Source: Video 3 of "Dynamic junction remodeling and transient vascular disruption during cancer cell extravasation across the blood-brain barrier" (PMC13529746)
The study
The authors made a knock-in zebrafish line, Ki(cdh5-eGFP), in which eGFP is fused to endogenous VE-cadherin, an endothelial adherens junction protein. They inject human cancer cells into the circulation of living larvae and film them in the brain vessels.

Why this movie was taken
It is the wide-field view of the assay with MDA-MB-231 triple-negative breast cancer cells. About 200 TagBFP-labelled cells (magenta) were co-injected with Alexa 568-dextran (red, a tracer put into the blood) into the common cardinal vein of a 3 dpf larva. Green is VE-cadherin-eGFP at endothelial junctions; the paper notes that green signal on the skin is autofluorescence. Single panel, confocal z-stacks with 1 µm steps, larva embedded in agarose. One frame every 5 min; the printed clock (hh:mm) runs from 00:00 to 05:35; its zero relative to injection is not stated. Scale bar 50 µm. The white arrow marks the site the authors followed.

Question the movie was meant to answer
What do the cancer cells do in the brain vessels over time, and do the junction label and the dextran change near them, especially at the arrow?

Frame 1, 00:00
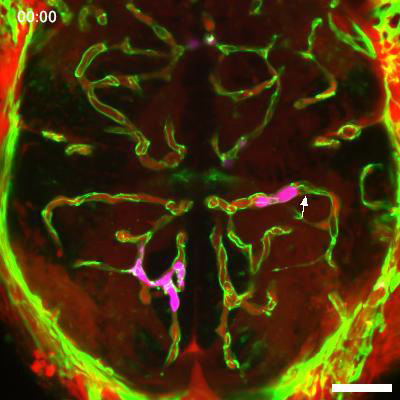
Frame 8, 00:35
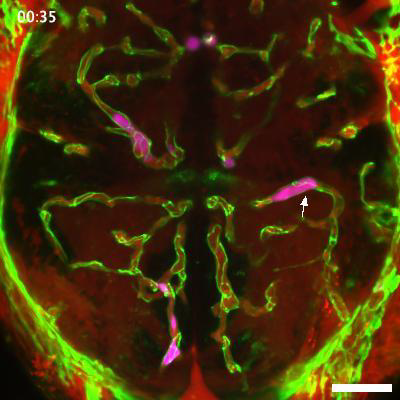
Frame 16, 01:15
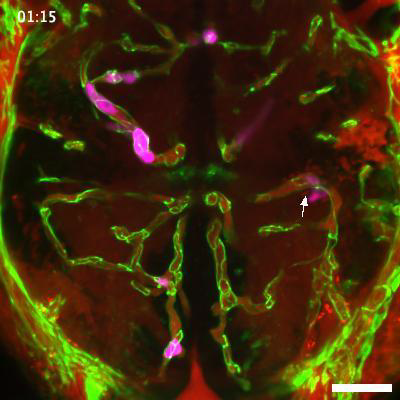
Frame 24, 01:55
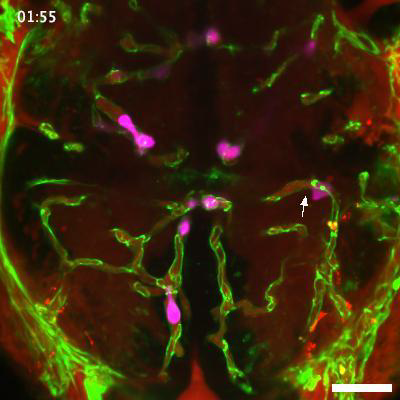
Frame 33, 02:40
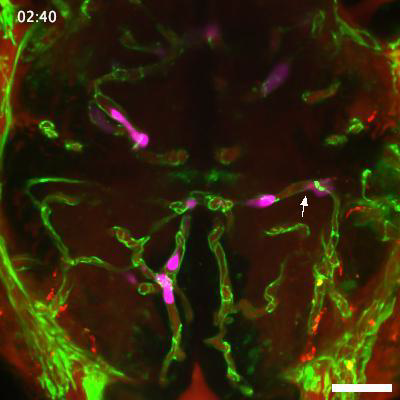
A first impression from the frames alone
Smooth round dextran pocket forms on the opposite side of the vessel from the displaced tumour body. Seen: after the plug gives way at 01:15, a compact, nearly circular dextran body sits against the outer wall (clear at 01:25 and 01:35) and then fades, while the TagBFP body lies on the inner side. The lateral cloud, in contrast, is ragged. About two thirds of the TagBFP signal disappears in the same interval. Inference: a free leak should spread, so a round outline suggests a bounded space. It could be an endothelial bleb or microaneurysm beside the compact VE-cadherin loop, or a torn tumour-cell piece that lost TagBFP and let dextran in. If so, the leak and the exit may be at different points of the wall, or part of the tumour cell may have died at the bend rather than escaped.

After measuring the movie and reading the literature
Round tracer pocket at a tumour-cell exit site
In the one breast-cancer-cell exit event filmed here, a smooth round pocket of blood tracer about 12 micrometres wide sat on the opposite side of the brain capillary from the remaining tumour body for about 15 minutes and then collapsed toward the vessel; what enclosed it, if anything, is untested.

What decides the meaning of this pocket was not available: a z view, an endothelial membrane marker, a tumour death marker and further events. The observation stands; the cause does not.

Seen, in 1 of 1 breast cancer exit events and 1 of 3 exit events overall: a tumour cell had plugged a brain capillary bend for over an hour and gave way at 01:15. From 01:20 to 01:35 a compact body of blood tracer, about 11-13 um wide, sat on the side of the vessel opposite the remaining tumour body. It had no TagBFP, and its faint green equalled bleed-through. The lateral dextran cloud was ragged by the same measure. The pocket then narrowed, and afterwards shortened toward the wall, over about 10 min. It was not a loss of plasma tracer.

Two coincidences are of interest. The area halved in the same five-minute step in which the bright VE-cadherin body at its base became two foci. But it read as one body again at frames 25 and 29, and red came back for one frame at 28, so ring closure as the cause is not established. And about 60 % of the TagBFP at the bend vanished in one frame, when a TagBFP lobe lay where the pocket then appeared. That stack may have caught the cell in motion.

Inference: an outpouching of the vessel at the breach leads narrowly (0.37). Zebrafish endothelium makes such dextran-filled basal blebs when its cortex is weakened, and many retract (PMC7603353); mouse brain endothelium blebs basally around breast cancer cells (PMC6699134). Against it, the pocket was brighter than the neighbouring lumen, and in Video 5 a compact dextran blob clear of the vessel also shrank in place. So the first reader's step from round outline to bounded space is not safe. A confined leak (0.32) and a torn tumour piece filled with tracer (0.25) remain open. A normal loop or artefact is unlikely (0.06).

It did not repeat: neither the A549 nor the A375 event shows a matching pocket.

The source paper reports dextran leakage, VE-cadherin condensation and ring-like repair for this assay. Its text does not describe the leak's shape, side or collapse, or the TagBFP loss. Fig 3B3 may show this very pocket; the figure could not be opened, and the supplement gave only a legend.

What would be left as new is one occurrence of a bleb-like tracer pocket at a tumour exit site in a brain capillary, if the bleb reading holds. I score it as a new case of a known kind, of modest interest.

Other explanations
1. Leak confined by tissue (cavity left by the cell, or a dextran-filled parenchymal cell). About 0.32. FOR: a compact dextran blob clear of the vessel in Video 5 shrinks in place, 278 to 21 px over frames 15-25, solidity 0.84-1.0; so round and shrinking does not need a vessel wall; pocket brighter than lumen. AGAINST: this one touches the wall and collapses within 10-15 min, faster than the Video 5 blob.
2. Tumour-cell piece that lost TagBFP and took up dextran. About 0.25. FOR: a TagBFP lobe at the site one frame earlier; bend signal falls by about 60 % and does not recover through frame 25; lost area (about 250 px) could hold the pocket. AGAINST: no double-labelled object caught; the lobe may be motion inside stack 16 or may have rejoined the lower body; the lost signal may have left in the flow or in z.
3. Normal vessel loop, phagocyte or compression artefact. About 0.06. AGAINST: absent before 01:15, no junction label on it, present in two renderings, collapses in place. The brief red at frame 28 is a weak point for this exclusion.

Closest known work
Nearest: PMC7603353 (opened, passages): zebrafish basal blebs that protrude abluminally, newly formed ones filled with luminal dextran, many retracting; also made at once by laser weakening of the endothelial cortex in 3 dpf larvae. Same: dextran-filled round body on the vessel that collapses. Differs: Marcksl1 overexpression or laser, mostly trunk vessels, membrane marker, no tumour cell. Left as new, if the pocket is a bleb: its appearance at a tumour-cell exit site in a brain capillary, n = 1.
PMC6699134 (opened, passages): mouse brain, 4T1 breast cancer; diapedesis often with blebbing of tumour and/or endothelial cells, basolateral endothelial blebs, large tumour-derived vesicles. Differs: mouse, days, no tracer-filled pocket in the passages read. Bears on the bleb reading and on the tumour-piece reading.
PMC10110397 (opened, passages): kugeln, transient spherical abluminal protrusions of zebrafish cerebral vessels, not flow-driven; no tumour cell; dextran content not found. The original (PMC6680135) could not be opened.
PMC4277486 (opened, passages): invasion-type and endothelial covering-type extravasation in zebrafish; no tracer pocket in the passages read.
PMC13529746 (source, opened): leak and ring reported, not this shape.

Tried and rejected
VE-cadherin rim on the pocket: not found; its green matches bleed-through. Fall of plasma dextran as the cause of the fade: rejected, a reference vessel box changes 64 to 58 over frames 16-23. Roundness as proof of a wall: rejected, because of the detached Video 5 blob and because a compact red body (189 px, solidity 0.90, axis ratio 0.81) was already present in Video 3 at frame 14 near the later lateral cloud, before the break. Lasting split or closure of the VE-cadherin ring: not established, one body again at frames 25 and 29. Double-labelled tumour residue: not found at 17-20. Census of compact red bodies: 15 hits in Video 3 (4 of them this pocket), 21 in Video 5, 8 in Video 6, mixing vessels, skin, granules and leak; not usable as a count of pockets.

